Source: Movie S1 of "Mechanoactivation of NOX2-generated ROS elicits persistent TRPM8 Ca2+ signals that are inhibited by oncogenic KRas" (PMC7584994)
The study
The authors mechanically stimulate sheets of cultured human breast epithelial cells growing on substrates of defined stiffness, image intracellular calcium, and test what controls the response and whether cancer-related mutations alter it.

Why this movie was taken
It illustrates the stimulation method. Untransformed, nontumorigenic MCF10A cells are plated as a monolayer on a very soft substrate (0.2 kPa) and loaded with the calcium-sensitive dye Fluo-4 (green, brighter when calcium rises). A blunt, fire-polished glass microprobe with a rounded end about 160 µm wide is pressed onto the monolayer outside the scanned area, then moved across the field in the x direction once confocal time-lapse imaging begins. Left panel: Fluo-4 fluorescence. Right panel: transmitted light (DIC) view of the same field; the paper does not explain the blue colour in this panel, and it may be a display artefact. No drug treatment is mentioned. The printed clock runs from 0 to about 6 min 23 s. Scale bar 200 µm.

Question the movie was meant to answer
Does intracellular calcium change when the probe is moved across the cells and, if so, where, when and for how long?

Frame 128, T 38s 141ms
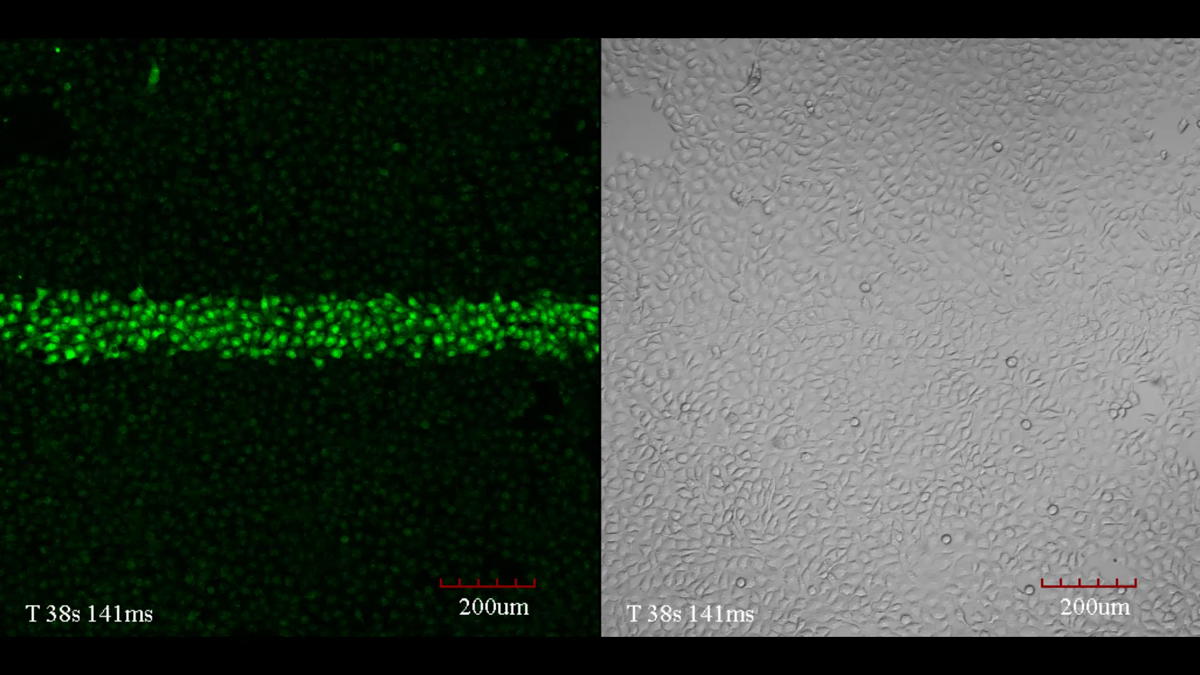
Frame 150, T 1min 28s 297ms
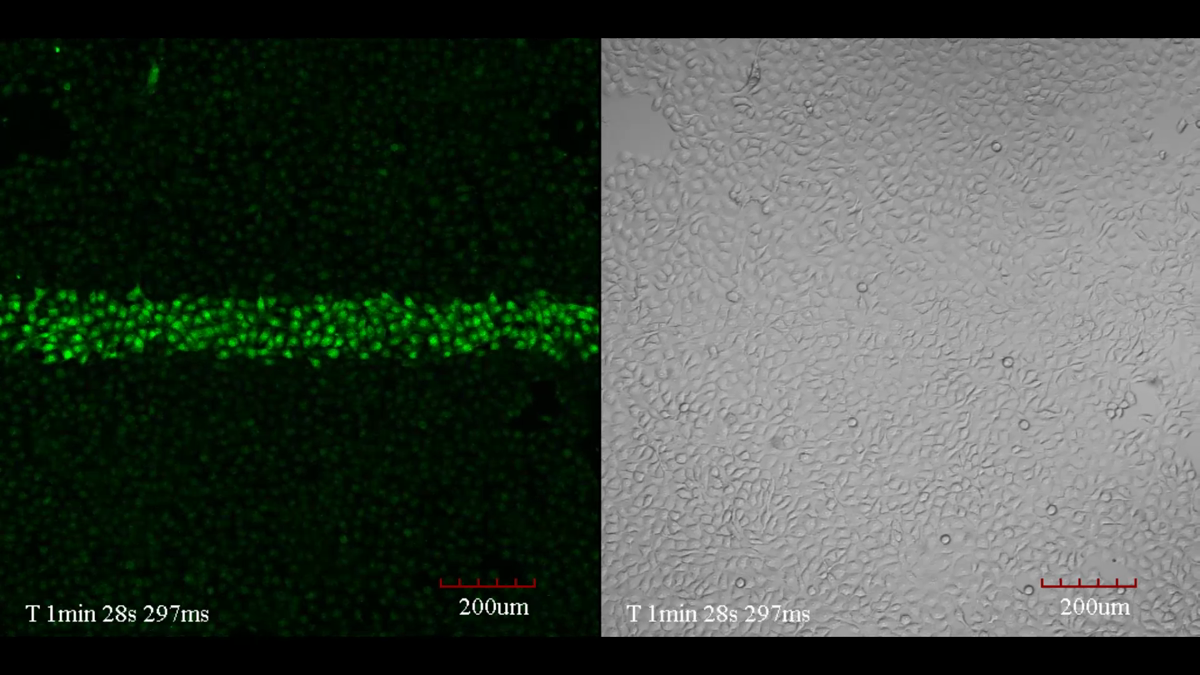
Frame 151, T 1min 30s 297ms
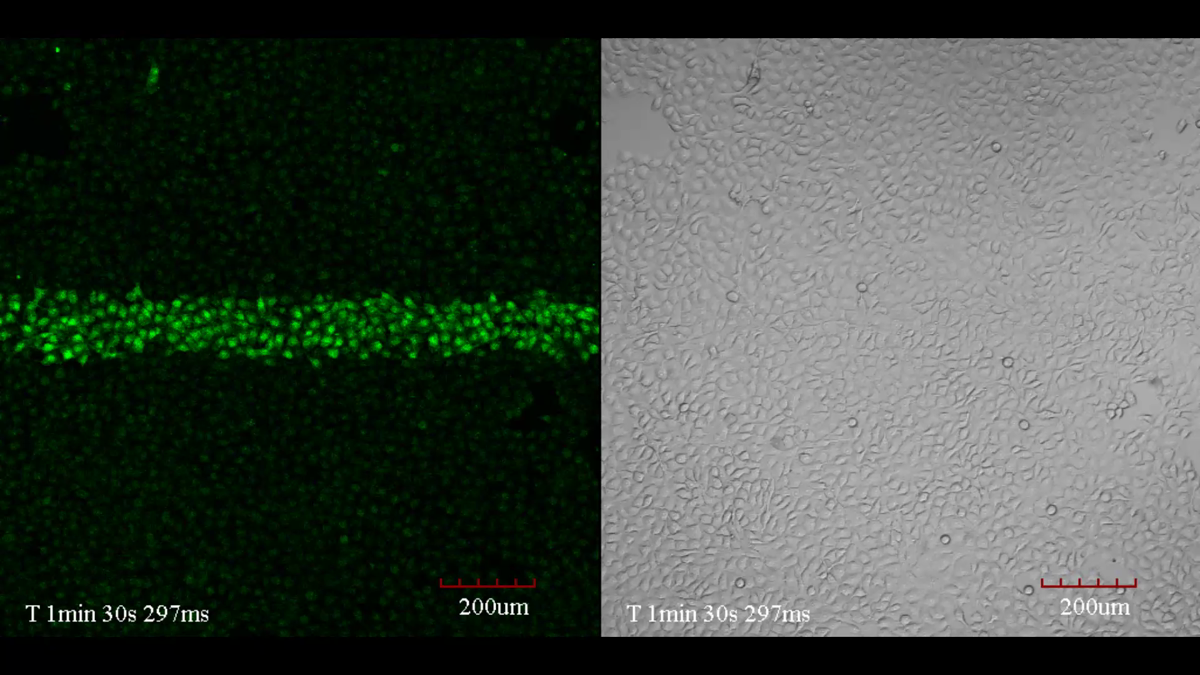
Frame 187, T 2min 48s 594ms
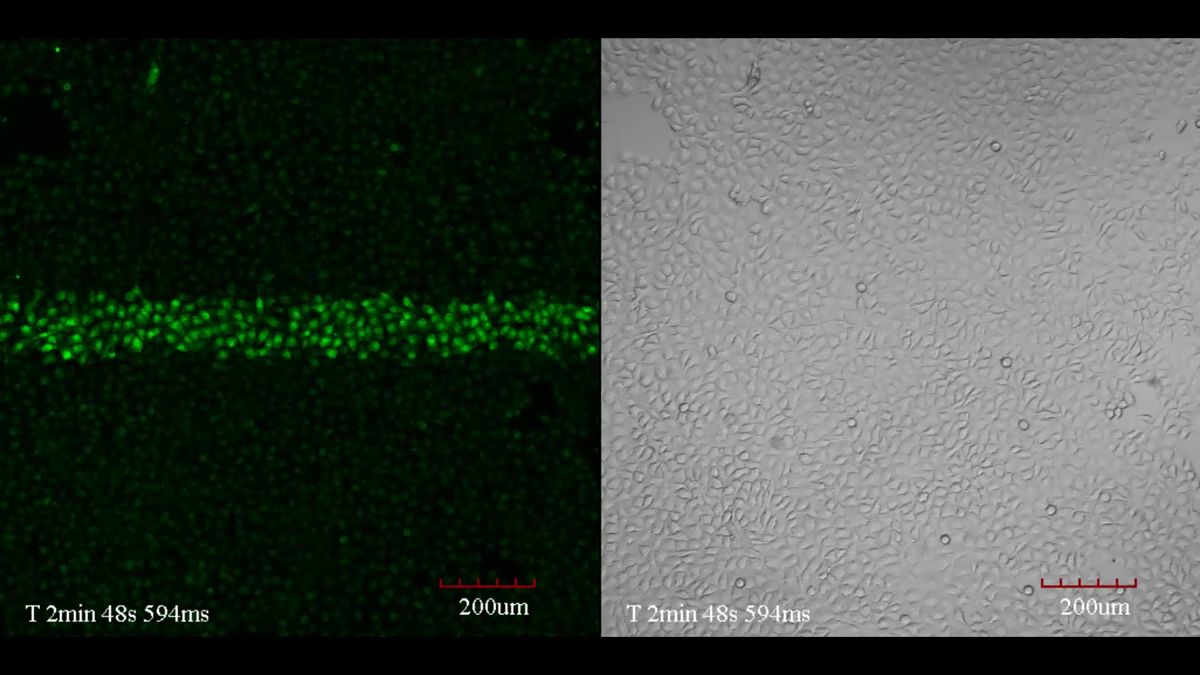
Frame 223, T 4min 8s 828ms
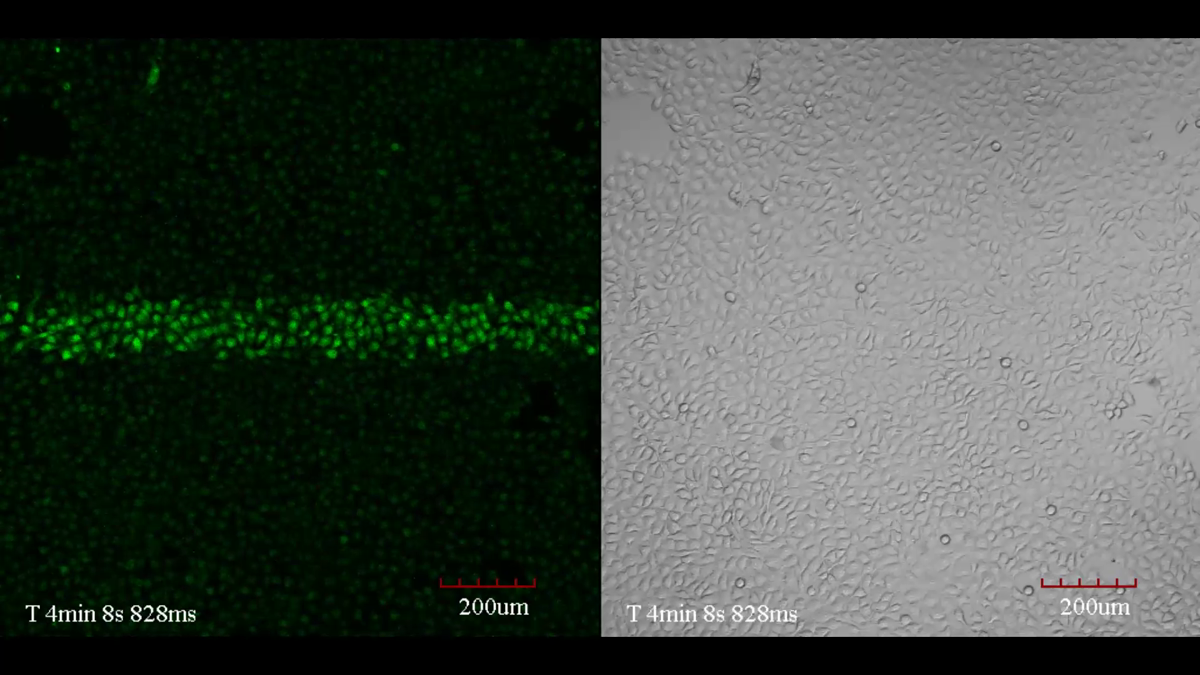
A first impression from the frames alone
Recovery works inward from the track margins. The strip narrows from about 2 min 48 s onward, and by 6 min some edge cells are near baseline while centre cells stay bright. By the notes, edge cells lose more than central cells of similar starting brightness, so a smaller peak alone does not explain it. Inference: response duration, as well as size, may be graded by the mechanical dose under the rounded tip. Alternatively, edge cells may be helped by quiet neighbours that absorb calcium or IP3 through gap junctions, or that dilute ATP or oxidants. These explanations differ biologically: cell-intrinsic memory of dose, or rescue by neighbours.

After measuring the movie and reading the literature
Track edges fade first; centre holds its signal
In one movie of breast cells pressed by a sliding blunt probe, the calcium signal fell at about the same pace across most of the track for two and a half minutes, after which 33 of 41 outer cells dropped below 45% of their peak while 38 of 42 cells on the midline stayed above it.

The tests that would settle the cause could not be made: local strain, a gap-junction blocker, and a track beside a cell-free gap. What follows is one track in one movie.

The lit track narrows from its margins. Its width at half height falls from about 117 to 94 um between 38 s and 6 min 23 s. Cells were followed through the sliding of the sheet. Among 166 cells, median retention of the peak runs from 0.60 near the centre line to 0.16 at the margin, and the trend remains with peak held constant (partial rho -0.43). A direct peak match is possible only in the middle range: 33 edge cells keep 0.32 and 76 central cells 0.59. The brightest fifth of cells shows no trend.

Most of the track dims at a common pace for about two and a half minutes, though the outermost 17 cells are already behind. Then the centre levels off while margins keep falling. Cells end in two loose groups; those below 45% of peak number 4 of 42 on the axis, 12 of 45, 19 of 36, 16 of 21, and 17 of 20 outermost. The fall is gradual and 24 of 164 cells are intermediate, so this is not a sharp switch. Bleaching, drift and saturation do not account for it; selective refocusing looks unlikely, but focus was not measured.

A falling mechanical dose towards the margin is the leading explanation, at about even odds. It is inferred from tip shape. The paper's shallower press lowers peak and persistence, but whether it lowers the retained fraction is not established. Its persistent phase needs NOX2 oxidants and TRPM8, which could be what marginal cells fail to sustain. Rescue by unlit neighbours stays open, because nearness to them and distance from the axis are almost the same measurement here.

The source plots distance-time maps whose soft-substrate bands taper, most clearly over 30 minutes, without comment in the passages I read. Figs 4-8 and the Fig. S8 plots were not opened. In the nearest paper I opened, urothelial cells near a scratch hold wider responses and higher plateaus, with peak-plateau and peak-baseline classes; endothelial cells hold calcium only after strong, long shear. What remains new is the peak-independent gradient inside a non-damaged stimulated strip: a new case of a known kind.

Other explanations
1. Rescue by unlit neighbours (gap-junction loss of calcium or IP3, dilution of oxidants). 30%, not excluded. For: lowest retention lies beside unlit cells; residuals correlate among neighbours (r=0.27, permutation p=0.0005), though shared local dose would do the same. Against: unlit fraction adds nothing once axis distance is included (t=0.1), a weak test because the two correlate at 0.81 and boundary distance at -0.93. Some cells on the axis also fall (4/42). Fluorescence outside creeps up (13.2 to 14.9 above, 14.9 to 16.1 below), which could be drift, optics or slight spread. ATP dilution: the Fig. S8 legend says apyrase had no effect in normal calcium (plot not viewed).

2. Smaller peak alone. About 5%: partial correlation and within-quintile permutation (mean rho -0.33, p<0.001) go against it, but peak is uncalibrated brightness and the brightest quintile shows nothing.

3. Dye saturation slowing central decay. About 5%: it predicts clearly slower early central decay; medians differ only slightly in that direction (0.154 against 0.174/min), and the large difference is late. Few pixels reach 250; cells below 150 agree.

4. Centre refocusing, or margins defocusing. About 8%: fine/coarse texture falls by similar amounts in centre (0.332 to 0.298), bottom edge (0.309 to 0.277) and outside (0.341 to 0.302, 0.349 to 0.314), less at the top edge (0.307 to 0.288); blur control 0.272. Focus itself was not measured.

5. Tracking loss. About 2%: a 2-px best-shift search keeps rho at -0.59 and two groups.

6. Bleaching: unlit cells do not dim.

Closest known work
PMC4387530 (opened by keyword): nearest. Human urothelial scratch wounds, single-cell analysis. Same: cells with peak then plateau and cells with peak then baseline; transient width and plateau height rise sharply within about 80-100 um of the wound, while peak height depends weakly on distance. Differs: a strip of cells was removed, and distance runs outward from the wound. Left as new: a similar split across the inside of a stimulated, non-damaged strip, with peak held constant.

PMC7948745 (opened): endothelial shear; 12 dyne/cm2 for 1 min gives sustained calcium through TRPV4 after Piezo1, weaker or shorter shear only a transient; a threshold is suggested. Same dose logic; different stimulus, cell and channel, no spatial pattern.

PMC5982755 (opened): same group's breast-cell scratch; wound-edge cells persist, neighbours recover. No gradient inside a stimulated strip found.

PMC7584994 (source, opened): tapering kymographs and a two-depth comparison.

PMC3629559 (abstract in search only): wound calcium flash and DUOX in fly embryos.

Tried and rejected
All 40 calls are used, so no further test or figure could be run or opened after review. Dense optical flow returned nothing; a block tracker failed on a library argument; its rewrite lost cells after about frame 223 (correlation 0.32-0.51 at frame 284) and was discarded for a low-order fit; one statistics script crashed. Axis distance could not be separated from boundary distance or unlit surroundings. Falling cells: a sigmoid beat an exponential in 55 of 68; those drop times are earlier farther out (rho -0.39, p=0.003), neighbour clustering of drop times not significant (p=0.06). Per-cell baseline before the press was not measured. Eight literature searches found no direct match; that does not show absence.

